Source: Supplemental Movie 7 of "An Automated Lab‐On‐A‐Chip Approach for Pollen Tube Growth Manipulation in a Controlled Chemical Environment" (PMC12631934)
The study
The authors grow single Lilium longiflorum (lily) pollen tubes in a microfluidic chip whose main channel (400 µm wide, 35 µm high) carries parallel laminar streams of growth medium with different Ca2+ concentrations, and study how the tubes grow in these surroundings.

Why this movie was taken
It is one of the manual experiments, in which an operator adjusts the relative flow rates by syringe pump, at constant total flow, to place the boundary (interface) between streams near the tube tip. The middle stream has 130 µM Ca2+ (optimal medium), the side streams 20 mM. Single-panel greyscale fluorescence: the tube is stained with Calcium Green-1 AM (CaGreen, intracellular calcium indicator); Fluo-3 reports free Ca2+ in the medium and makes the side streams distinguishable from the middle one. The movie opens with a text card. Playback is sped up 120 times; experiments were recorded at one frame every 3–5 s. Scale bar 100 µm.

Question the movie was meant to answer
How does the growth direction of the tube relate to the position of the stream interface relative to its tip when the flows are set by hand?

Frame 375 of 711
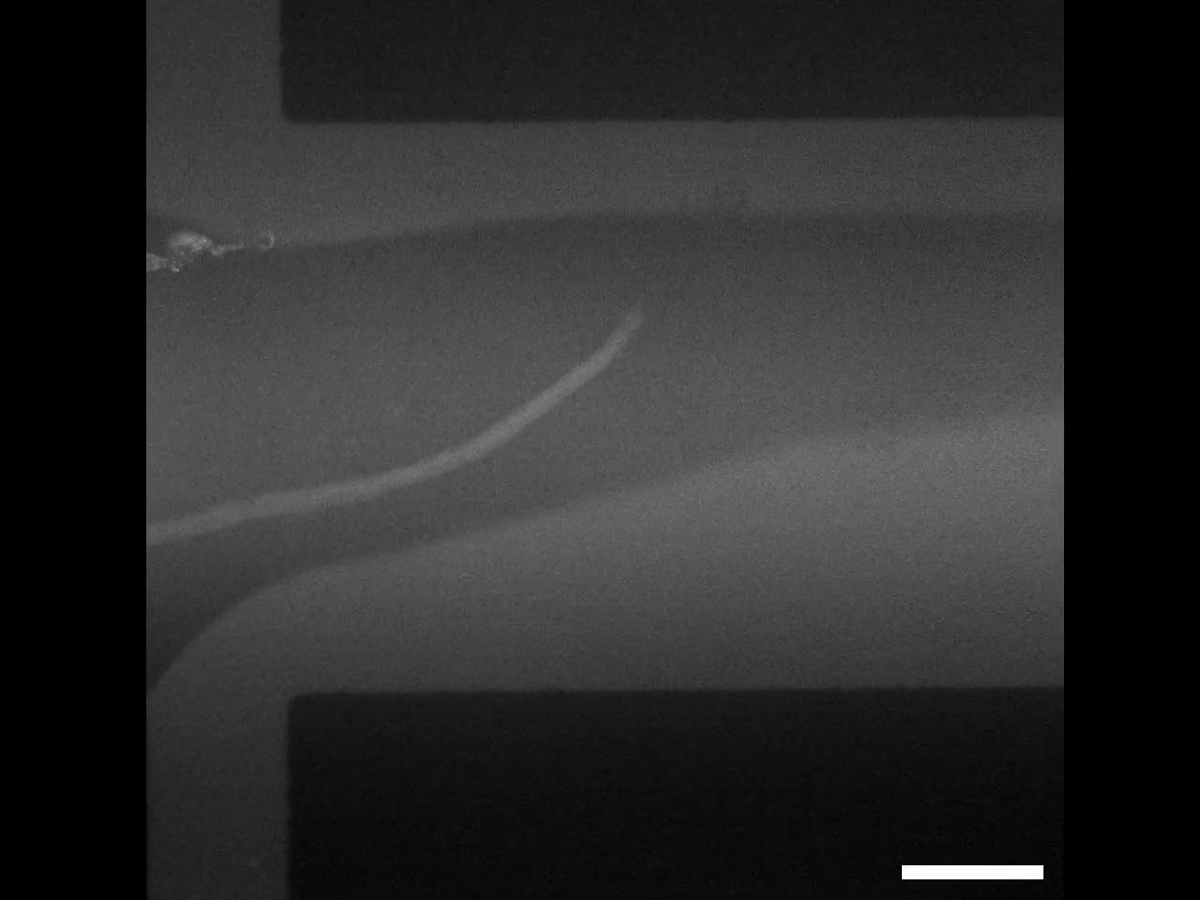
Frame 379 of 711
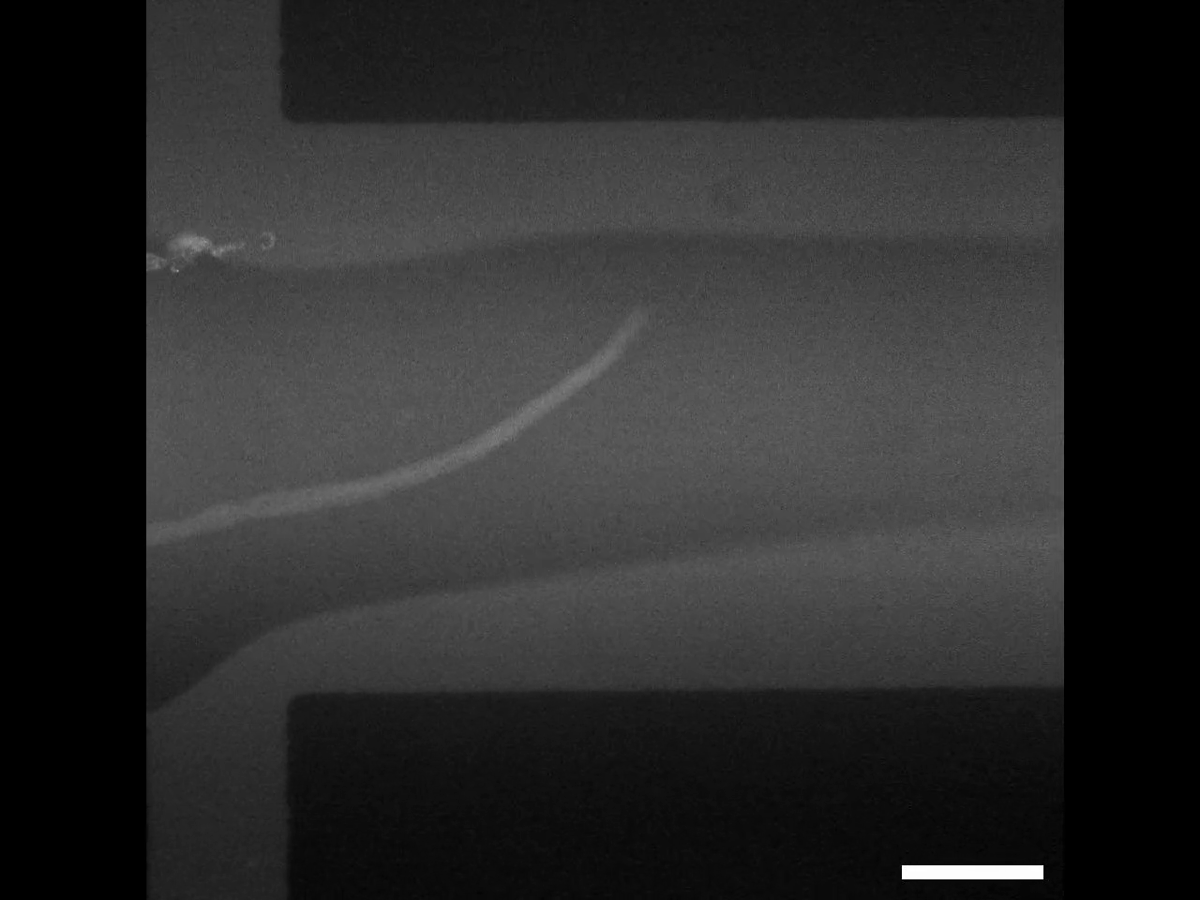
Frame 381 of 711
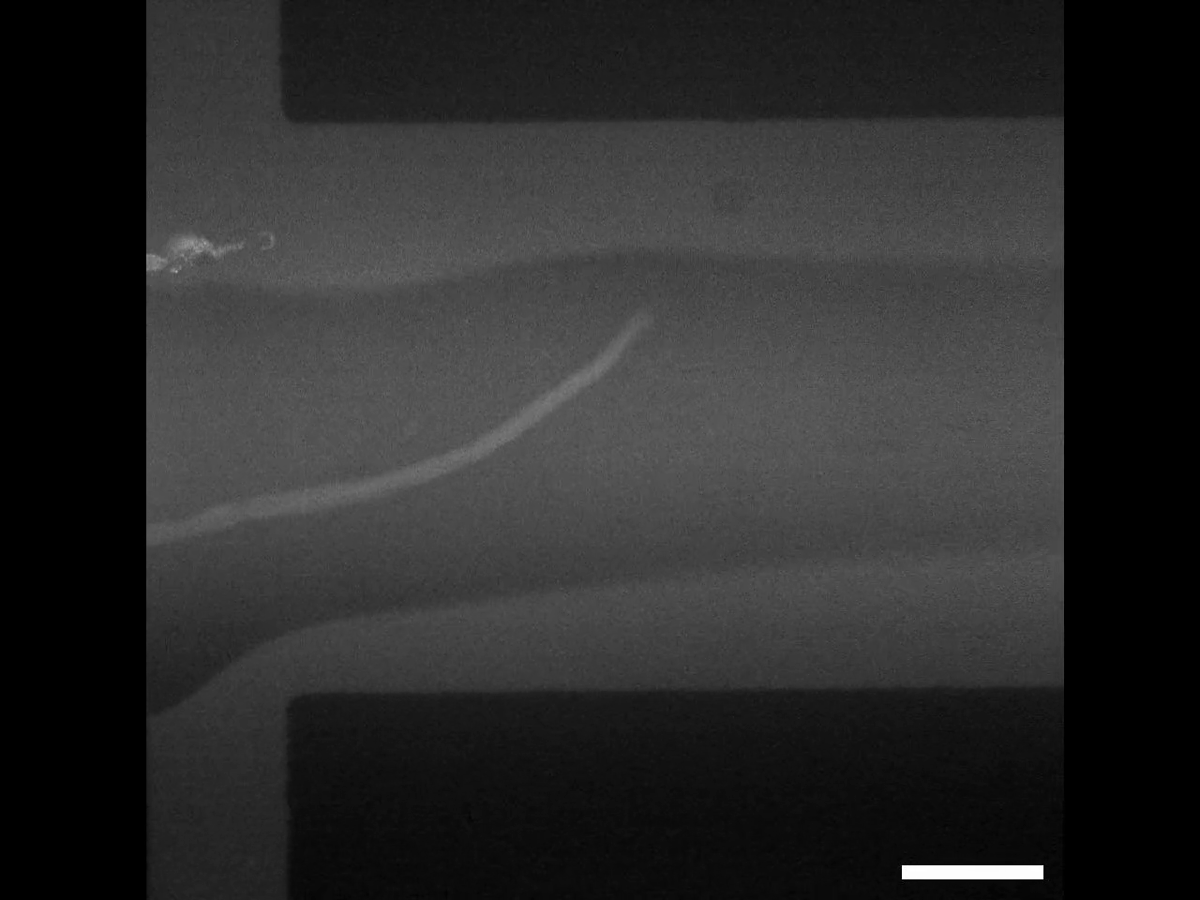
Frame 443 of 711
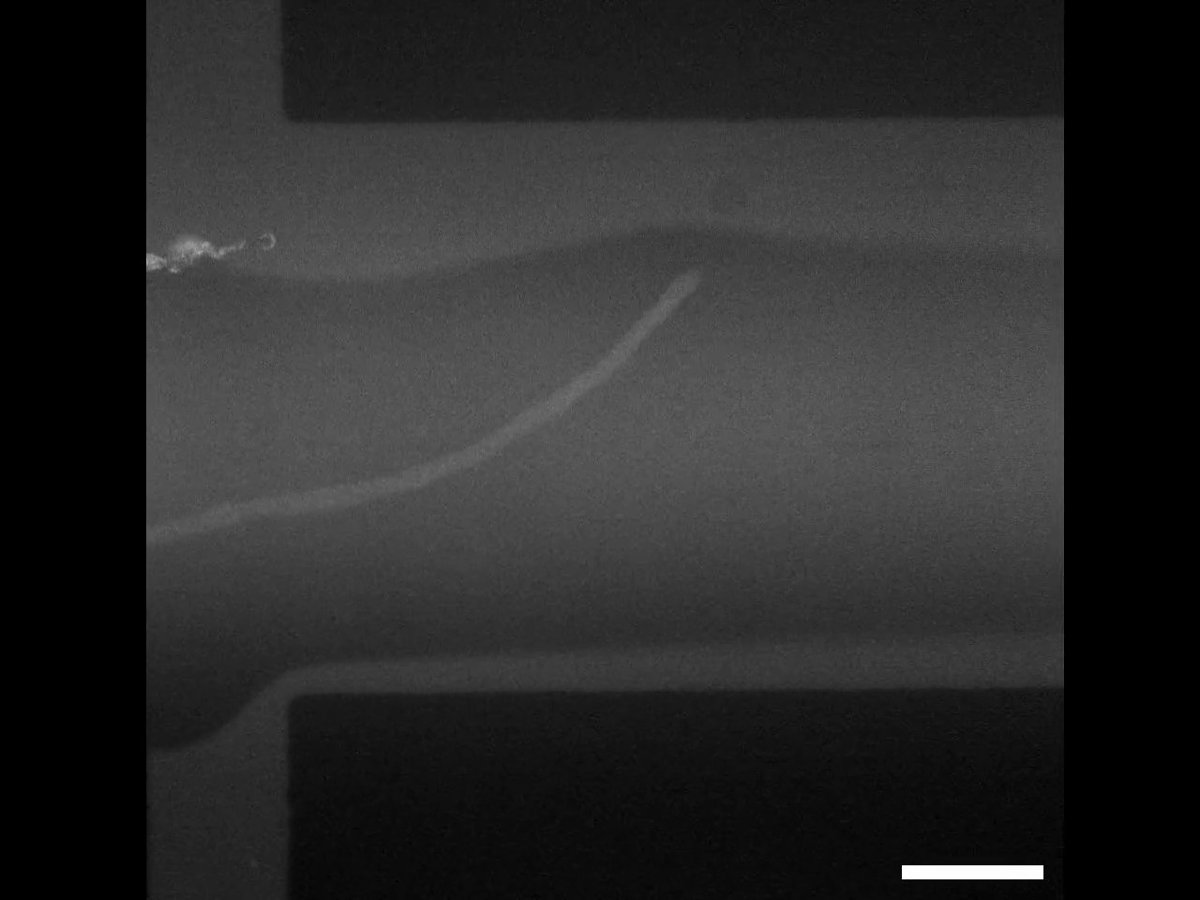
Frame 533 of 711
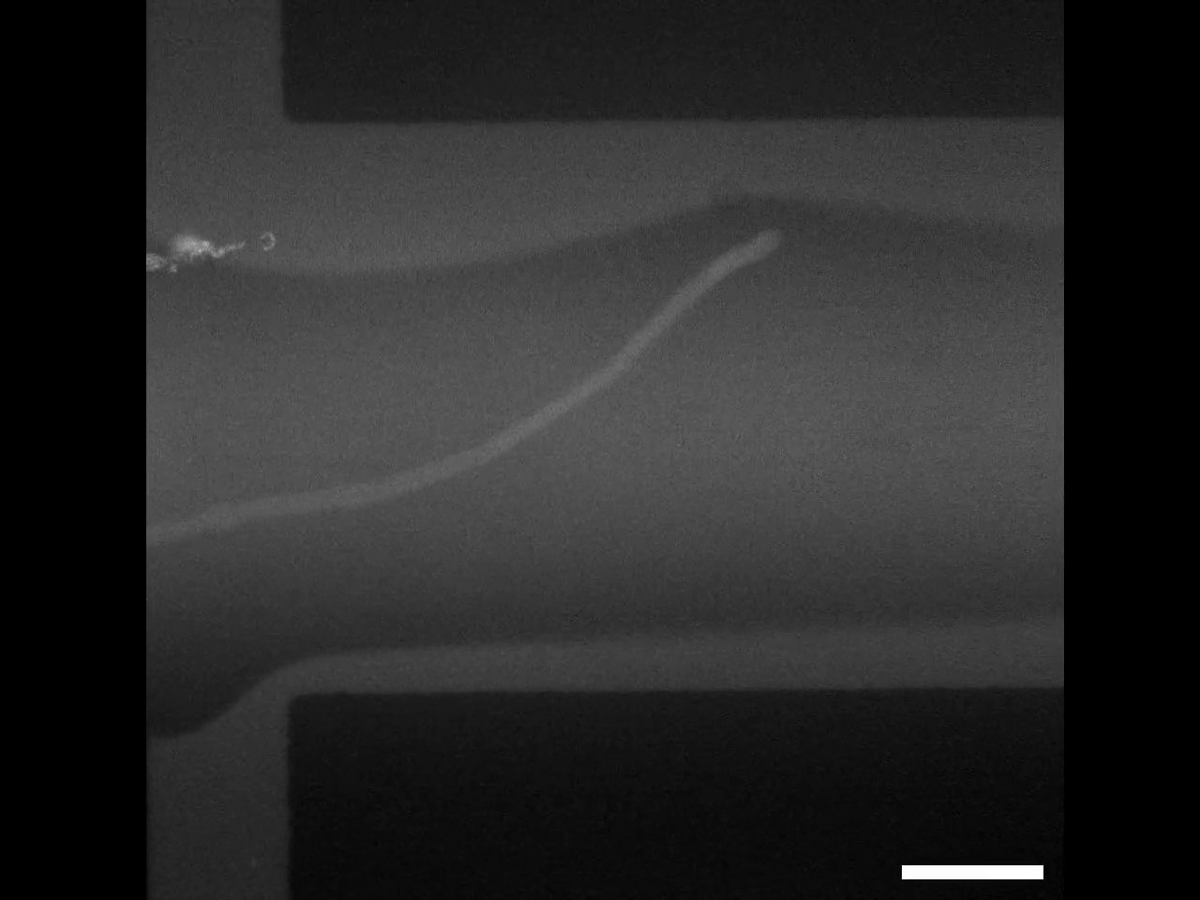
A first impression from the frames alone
The apex holds course for minutes beside the high-Ca2+ boundary, then turns away after a long delay. Seen: the tube keeps a heading of about 45-50° while the boundary is brought to within about 13-25 µm. The newest segment flattens to about 25-30° only between roughly frames 487 and 533, about 4-5 min after close approach and after the boundary has been drawn back somewhat. The first bend (frames 82-151) began within about a minute of a similar distance. The main difference is geometry: the first boundary lay along one flank and this one lay nearly across the growth axis. Inference: the apex may read the difference across its dome rather than absolute Ca2+ or distance. A head-on step would then give no directional signal until growth or flow makes the exposure lopsided. A slow repolarisation clock is the alternative.

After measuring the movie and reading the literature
Slow turn from calcium; head-on explanation fails
In one movie, a lily pollen tube kept its course for roughly one to four minutes after a calcium-rich stream came close to its tip and then slowly turned away, but this stream met the tip at nearly the same angle as an earlier one, so a head-on approach does not explain the wait.

The needed test, equal steps at several boundary angles in many tubes, cannot be run on these movies. What follows rests on one tube and two approaches.

A growing lily pollen tube was approached by a stream carrying 20 mM Ca2+, first from below and then from above. The first reader saw the tip hold its course for minutes on the second occasion and proposed that a boundary lying across the growth axis gives the dome no left-right difference to read.

The hold is real, in 1 of 2 approaches. The newest wall stays at 48-51 degrees while the upper boundary moves from 71 to about 20 um from the tip. The tube then turns away by growth: older wall behind the bend rotated only 0-3 degrees. But the turn starts earlier than stated, with fitted onset at frame 421 or 445 depending on segment length. That is about 1.7 or 3.3 minutes after the boundary came within 25 um, at an assumed 4 s per frame.

The contrast with the first turn is weak. On the short segment the two delays overlap (3-43 and 10-43 frames); only on the long segment do they separate, and there the first bend starts at or before close approach. The first turn was also slow, 16 degrees over about 100 frames.

The geometric explanation does not survive. At closest approach the boundary met the growth axis at 41-48 degrees the first time and 48-58 degrees the second, at similar distances, and the first boundary wraps round the front of the tip. It lay along the flank only later, after withdrawal to about 35 um.

History and dose did differ. The tube had just bent upward from about 40 to 59 degrees with the upper boundary more than 70 um away, and exposure was set by hand. The paper's simulation puts the two-sided Ca2+ difference near zero by 20-30 um, so a weak cue is expected. That is my preferred account, but it is inferred. Two facts sit badly with it: both turns continued with the boundary 26-37 um away, and the first approach was shorter yet its turn was no later.

The source paper already names the difference across the tip as the likely cue and blames hand-set distance for variable turning. Fig S9 shows these same turns, and automated runs show a plateau before turning. By eye, a lag appears in 2 of 5 other movies; the rest could not be timed. The finding is largely ordinary.

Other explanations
1. Head-on versus flank geometry (reader), about 5%. Against, 2 of 2 approaches: at closest approach the heading-to-boundary angle was 41-48 deg in the first (frames 77-85) and 48-58 deg in the second (401-429). Distances were 14-22 vs 19-24 um nearest, 22-28 vs 21-31 um straight ahead; the first boundary wraps steeply in front of the tip. The boundary did lie more along the flank (0-28 deg) after frame 89, once withdrawn to ~35 um, so geometry during the later growth of bend 1 did differ.
2. Fixed repolarisation clock, about 10%. For: the two lags overlap on the 20 um segment; lags by eye in Movies 6 and 11. Against: they differ on the 40 um segment.
3. Flow-driven bending, about 5% for this bend (0-3 deg in older wall), substantial after frame ~590.
4. Spontaneous wandering, about 15%. For: the bend of 15-20 deg at 335-375, and a first onset possibly before close approach. Against: both main bends point away from the near boundary, and the paper reports no turns in 5 equal-Ca2+ controls.
5. Direction memory (see novel case), about 5%.

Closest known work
Nearest: PMC12631934 (source, opened): same tube and turns, two-sided-difference account, plateau then turn in Fig 5; it does not compare the two delays. What is left as new is only that comparison, from one tube, and it is not secure.
PMC5698331 (opened, passages only): Arabidopsis attraction to LURE1, where steep gradients give quick sharp turns and shallow gradients slow smooth ones, with active ROP1 shifting before the turn; an attractant, not Ca2+ avoidance.
PMC11288418 (search abstract only): fungal hyphae steering in a two-layer flow.
PMC6092427 (search abstract only): lily growth oscillation, not turning.

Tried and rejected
First tracing attempts failed (a check gave no output; a check started outside the image), replaced by a check. The column-path detector follows only the upper boundary and fails where the boundary touches the tube (e.g. frame 625); replaced by ray detection. The tangent at frame 87 (86 deg) is an outlier from a mixed boundary fit and was left out; taken at face value it would make the first approach more head-on, which also speaks against the reader. Nothing was detected at frame 379 (low contrast), and a check's last line was cut off. Frame interval is assumed, not read from the file. Other movies were judged by eye only. Literature: 5 title-and-abstract searches.

